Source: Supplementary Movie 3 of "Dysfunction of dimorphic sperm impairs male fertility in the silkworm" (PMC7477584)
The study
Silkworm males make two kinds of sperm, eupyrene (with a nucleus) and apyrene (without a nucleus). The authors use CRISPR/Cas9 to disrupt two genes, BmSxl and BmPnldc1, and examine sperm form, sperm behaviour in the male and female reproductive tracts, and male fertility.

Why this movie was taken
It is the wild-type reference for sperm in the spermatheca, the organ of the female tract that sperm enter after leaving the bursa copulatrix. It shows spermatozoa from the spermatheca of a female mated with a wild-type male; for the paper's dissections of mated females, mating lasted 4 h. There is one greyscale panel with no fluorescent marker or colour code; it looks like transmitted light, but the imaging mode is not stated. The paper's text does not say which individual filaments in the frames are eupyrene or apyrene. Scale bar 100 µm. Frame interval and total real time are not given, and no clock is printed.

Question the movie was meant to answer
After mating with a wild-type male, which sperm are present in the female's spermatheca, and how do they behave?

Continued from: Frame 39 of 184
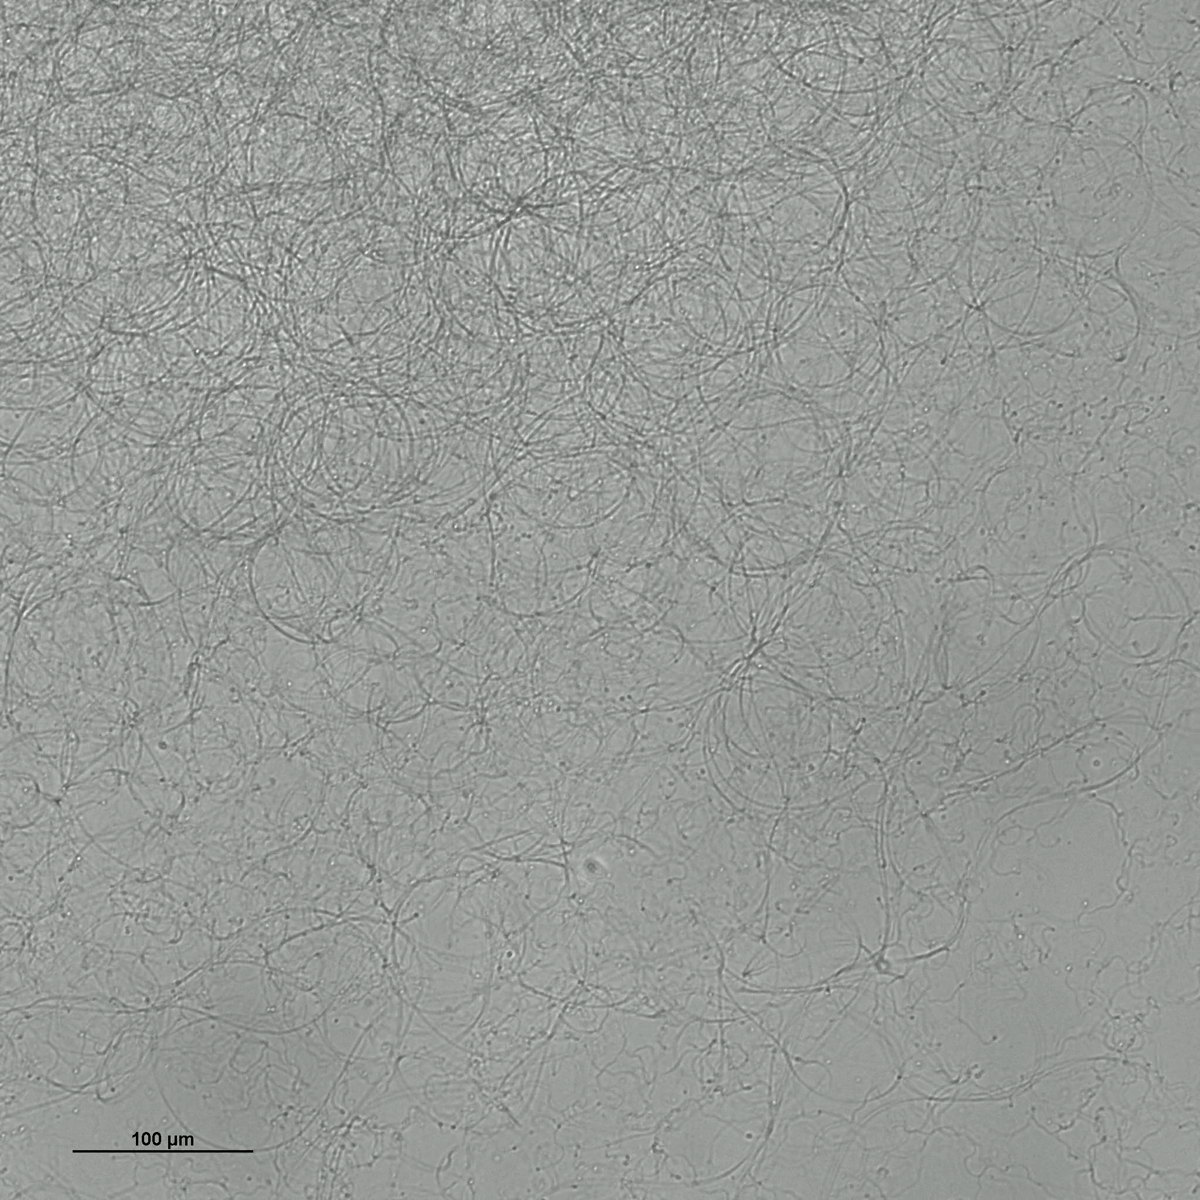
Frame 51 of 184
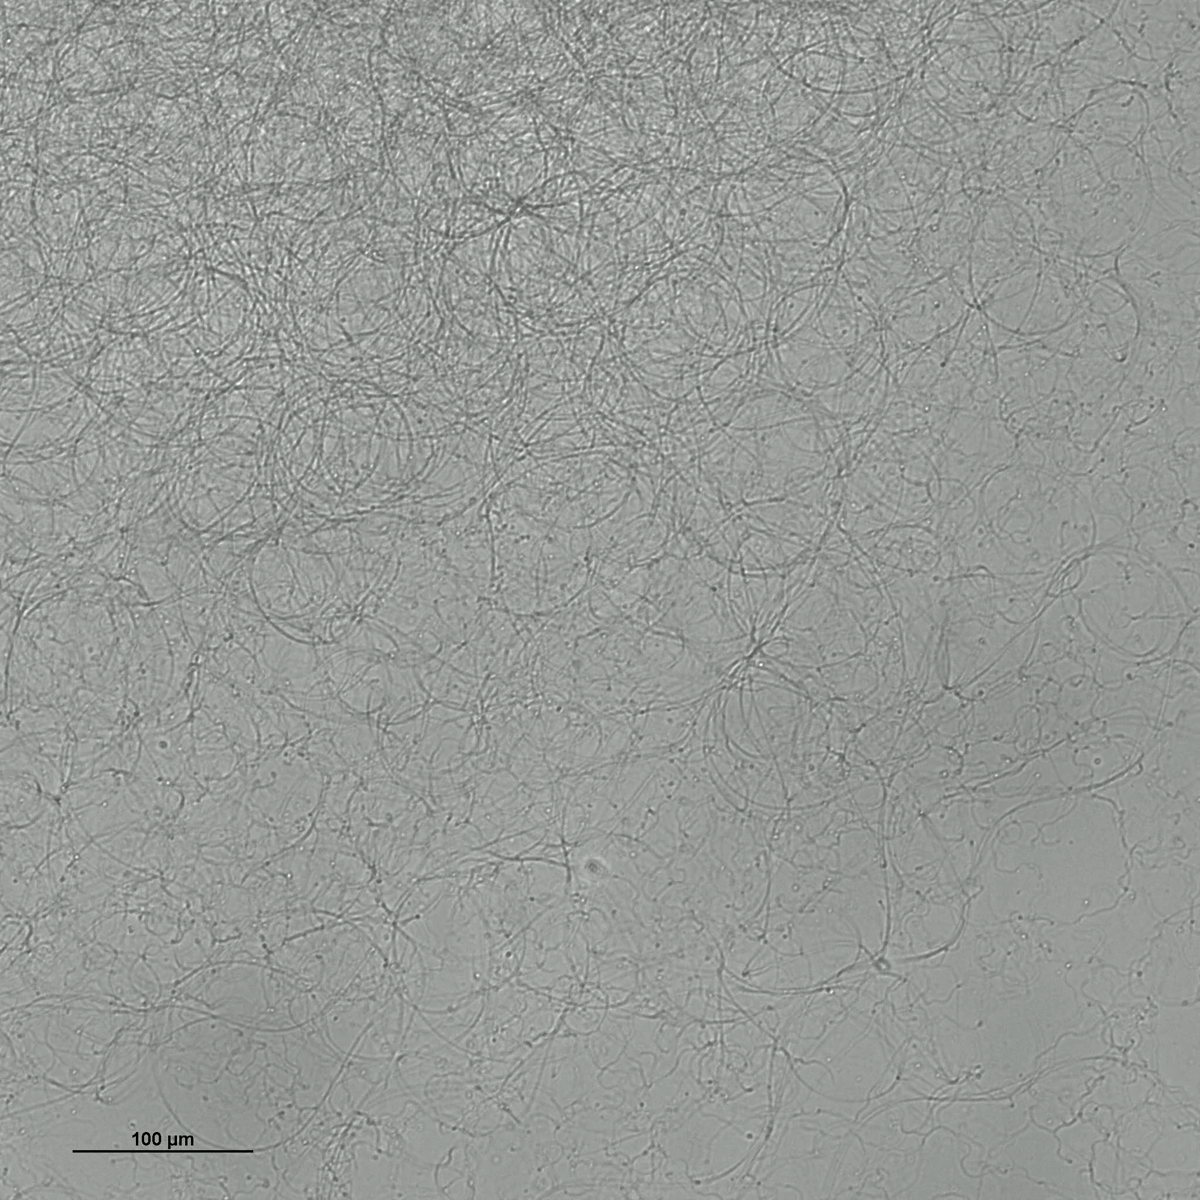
The spermatheca sample behaves as a stable scaffold of smooth sperm threaded with active kinked ones. The nested rings stay centred where they were, and the broad loop just below keeps a nearly complete rim while strands cross its interior. The two main star-shaped convergence points stay fixed. Around them, kinked filaments take up new bends, so the preparation is far from inert.

In *Bombyx*, initiatorin, a protease from the male tract, activates apyrene sperm and dissociates eupyrene bundles (PMC10926456). Separate smooth sperm beside bending kinked sperm are what that activation should leave: eupyrene sperm freed from their bundles and apyrene sperm able to move. The movie shows the state afterwards and does not test the enzyme. The slight movement of smooth sperm could be their own or passed on by neighbours.

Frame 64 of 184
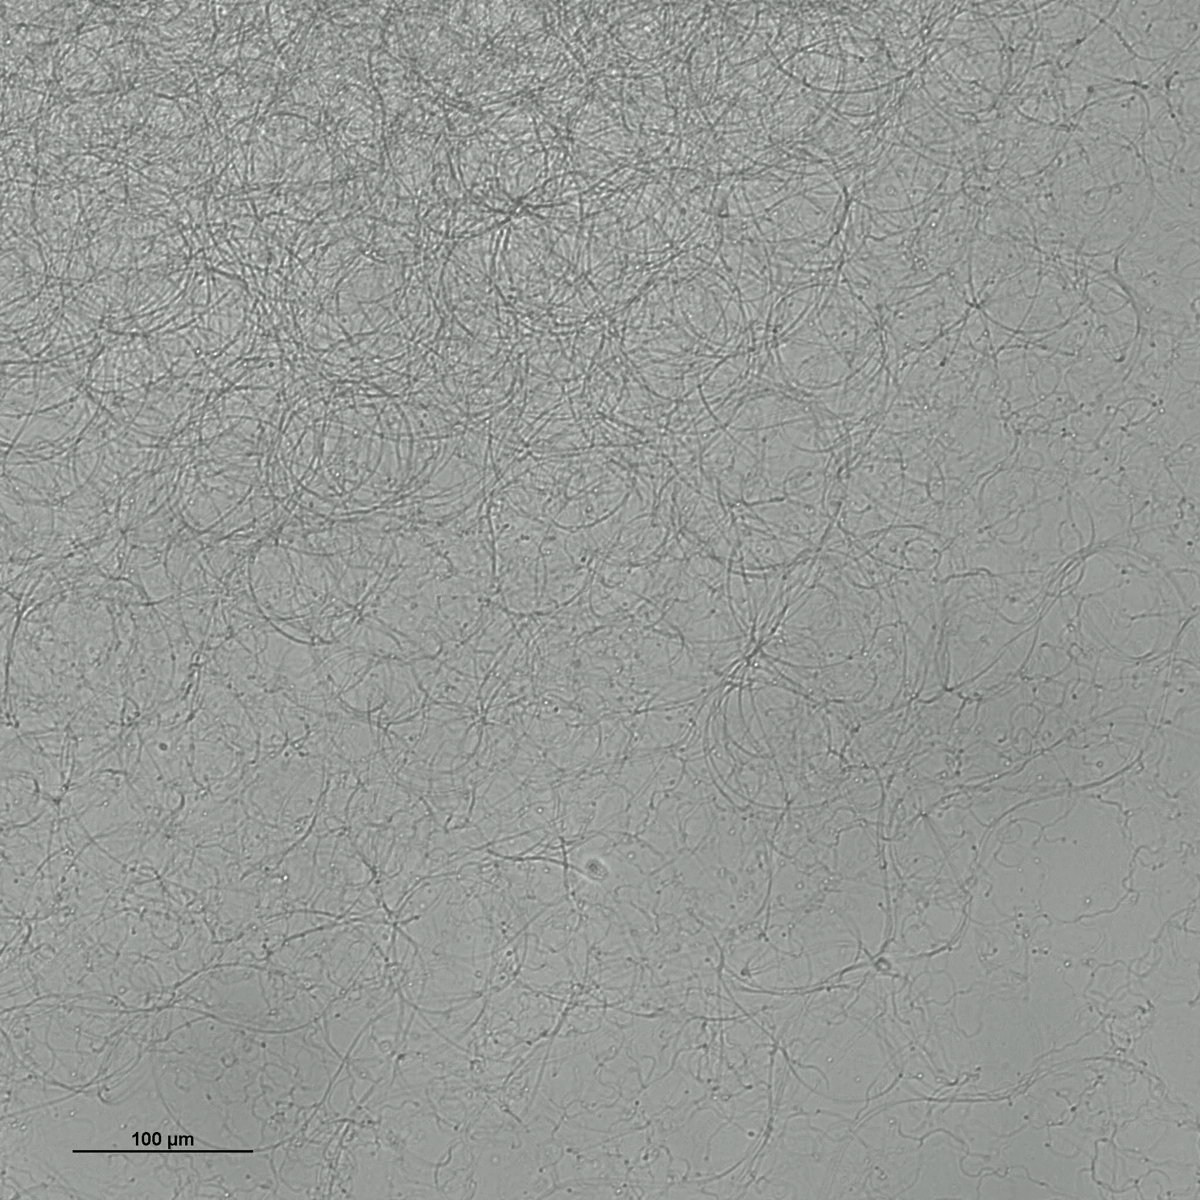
Individual kinked sperm can be seen changing shape at the sparse side. Beside a pair of smooth arcs, one pushes out a small curved end that becomes a hook and then shows a dark tip, while the arcs beside it keep their course. Nearby filaments shift their bends in other directions. Local changes with different directions are hard to get from flow and fit dynein-driven bending; the whole wave cannot be followed along one flagellum.

In the dense part, strands of the nested rings shift spacing around the same centre, and the broad loop remains complete. The star-shaped convergence points hold. Smooth sperm therefore still change little and kinked sperm much more. The hooked sperm does not swim away, so contact with the glass or neighbouring cells probably restrains part of it.

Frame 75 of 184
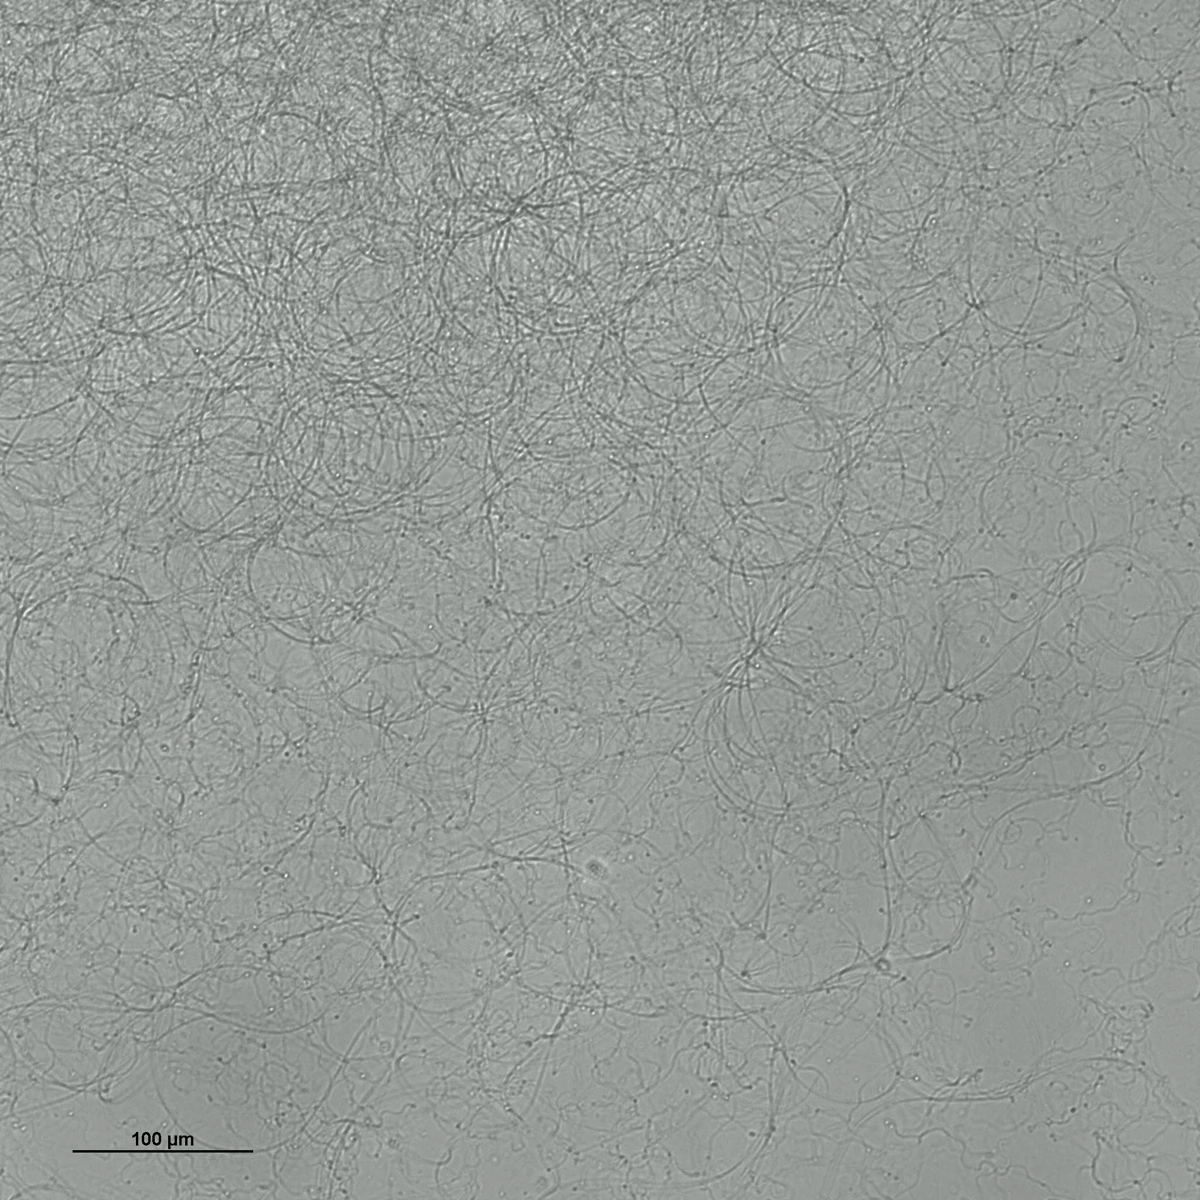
The kinked sperm remain active while the smooth framework persists. The one beside the paired arcs draws in its curved end and extends it again, while another nearby alters its kinks, so these flagella change shape repeatedly without leaving their place. Some kinked filaments do keep a recognisable course, which is expected if part of their length is attached. The nested rings, broad loop and both main star-shaped convergence points persist.

In another moth, *Spodoptera litura*, 12 hours after mating 82.7% of apyrene but only 23.4% of eupyrene sperm were motile (PMC10926456). Unequal activity in the same spermatheca would therefore be normal, and the quiet smooth sperm need not have lost function. Dissection may still have changed how both types move, so the difference cannot be taken as the exact behaviour in the intact organ.

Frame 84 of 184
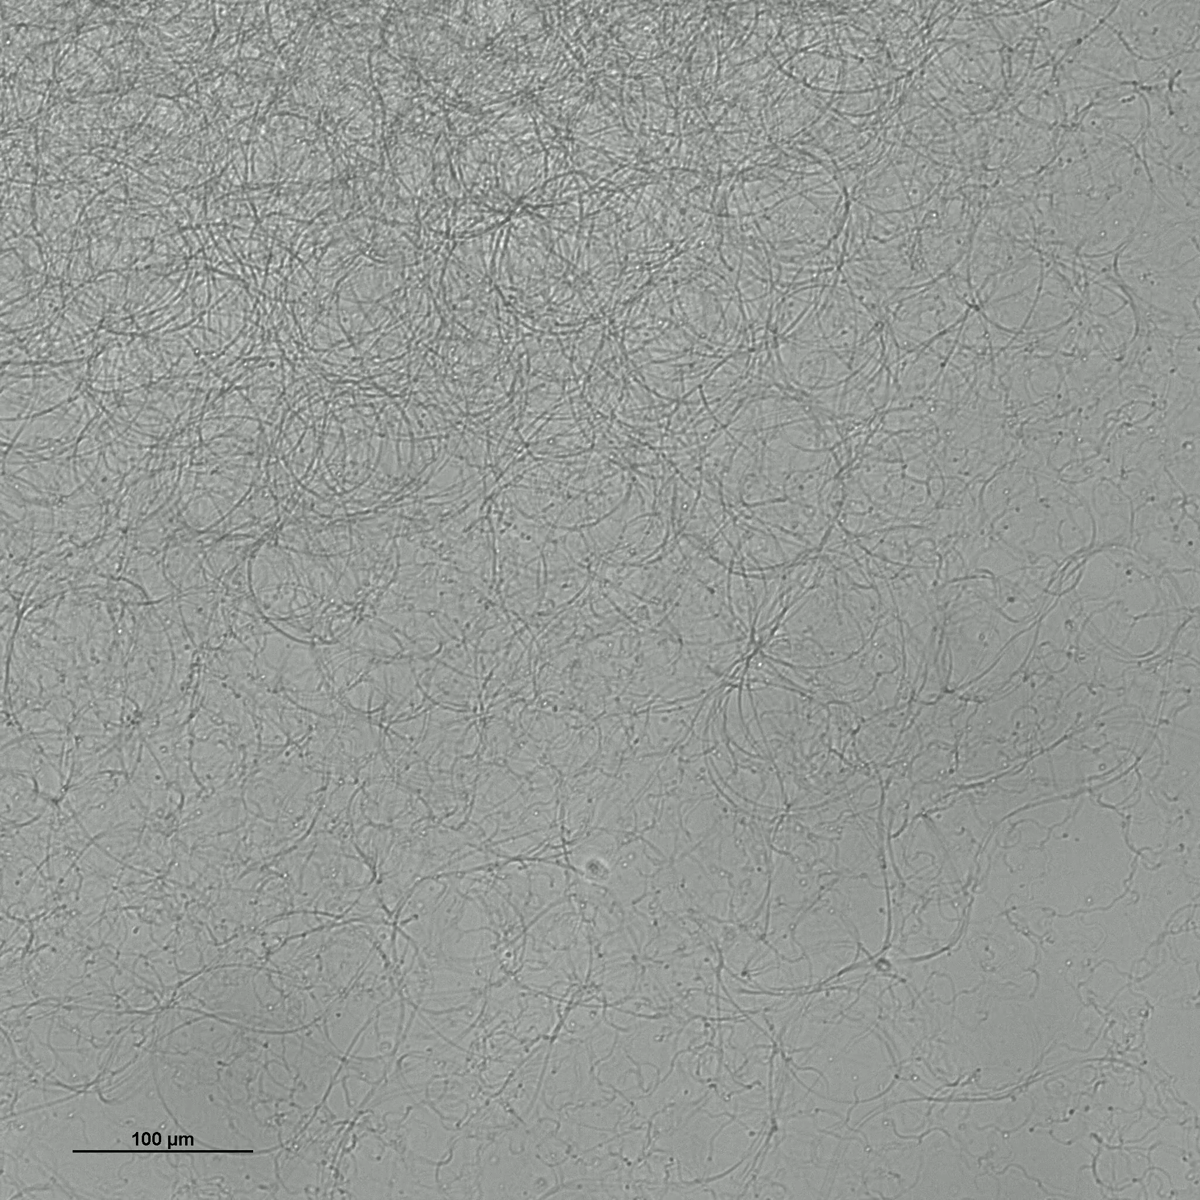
The smooth sperm stay tethered at fixed points while kinked sperm move between them. The two main star-shaped convergence points keep their positions to within about a micrometre, and the curved strands fanning out below the larger one keep much the same arrangement. The nested rings shift crossings slightly around the same centre, and the broad loop keeps its outline.

A chance crossing should wander as its strands move, so these points are more likely real attachments, with sperm stuck to each other or to the glass. Smooth arcs dominate them, and star-like clusters could form where eupyrene sperm remain attached after their bundle opens, though simple adhesion would look the same. Away from these points, the kinked filaments change posture more than the smooth arcs, so the tethers hold the framework without stopping the active cells. No sperm is clearly seen leaving.

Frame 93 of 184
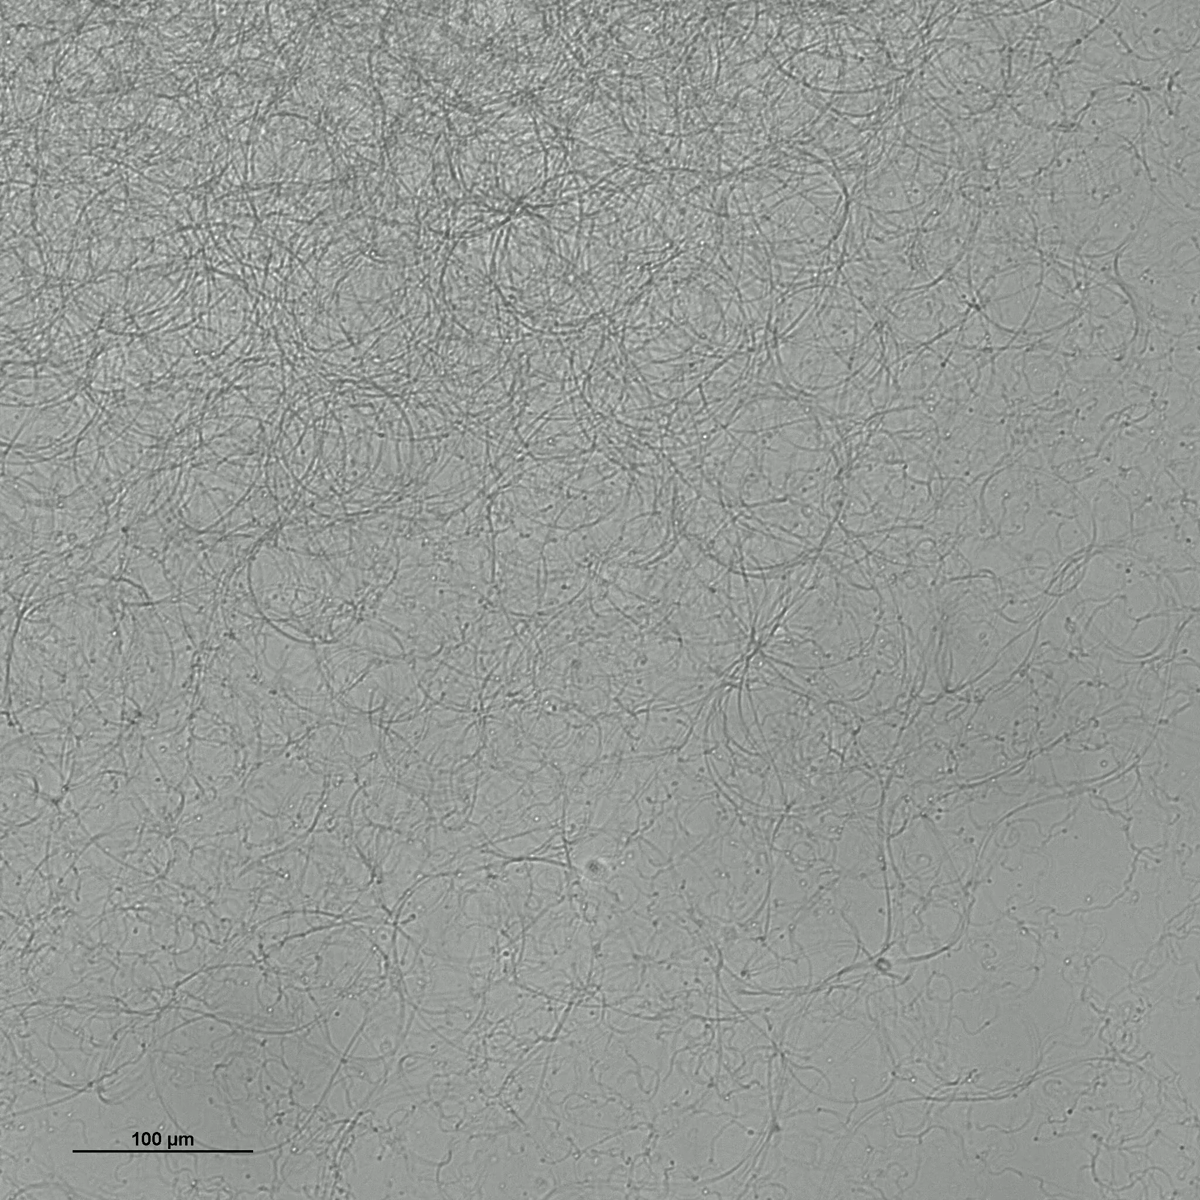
Kinked sperm continue to bend at the same level as before, and at the sparse side one near an upright hooked neighbour begins to curl its free end. The smooth sperm rearrange less: strands of the nested rings shift in small steps around the same centre, and the broad loop and main star-shaped convergence points stay in place.

A comparison helps with the cause. In the paper's bursa movie after mating with males lacking BmSxl, smooth sperm without normal apyrene companions lie almost still. Passive jostling therefore does not by itself reshape such sperm, so the slow shifts of smooth sperm here need either their own dynein activity, gained by the time they reach the spermatheca, or pushing by the kinked sperm around them. The two organs differ, so the comparison cannot choose between these. The kinked sperm are the clearest active source in this field.

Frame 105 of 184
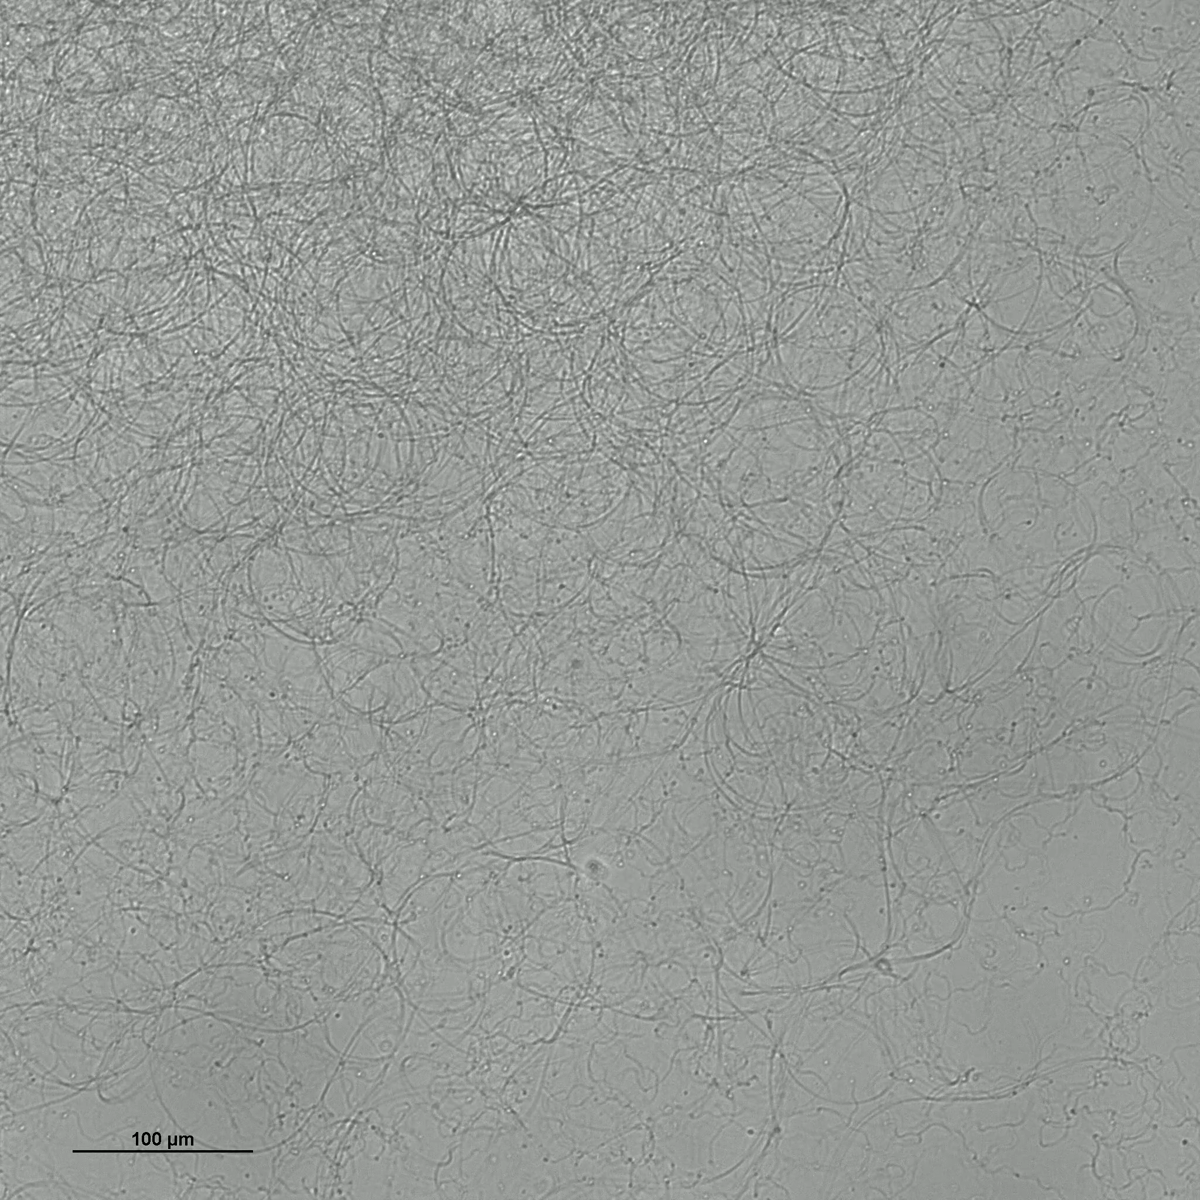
A kinked sperm at the sparse side curls its free part into a small loop, roughly 15 to 20 µm across, while the smooth rings around it keep their form. Such a tight bend is much sharper than the curves of the smooth sperm, whose rings are 65 to 100 µm across, so curvature does help separate the two forms here. Active bending is the likely cause, although a flexible flagellum held at both ends could also buckle into a loop.

The broad loop beside the nested rings and the thin ring at the sparse edge keep about the same amount of visible rim. Both main star-shaped convergence points stay in place. The smooth, probably eupyrene, sperm thus remain a persistent framework, and the kinked, probably apyrene, sperm account for most of the visible reshaping. None is clearly seen leaving.

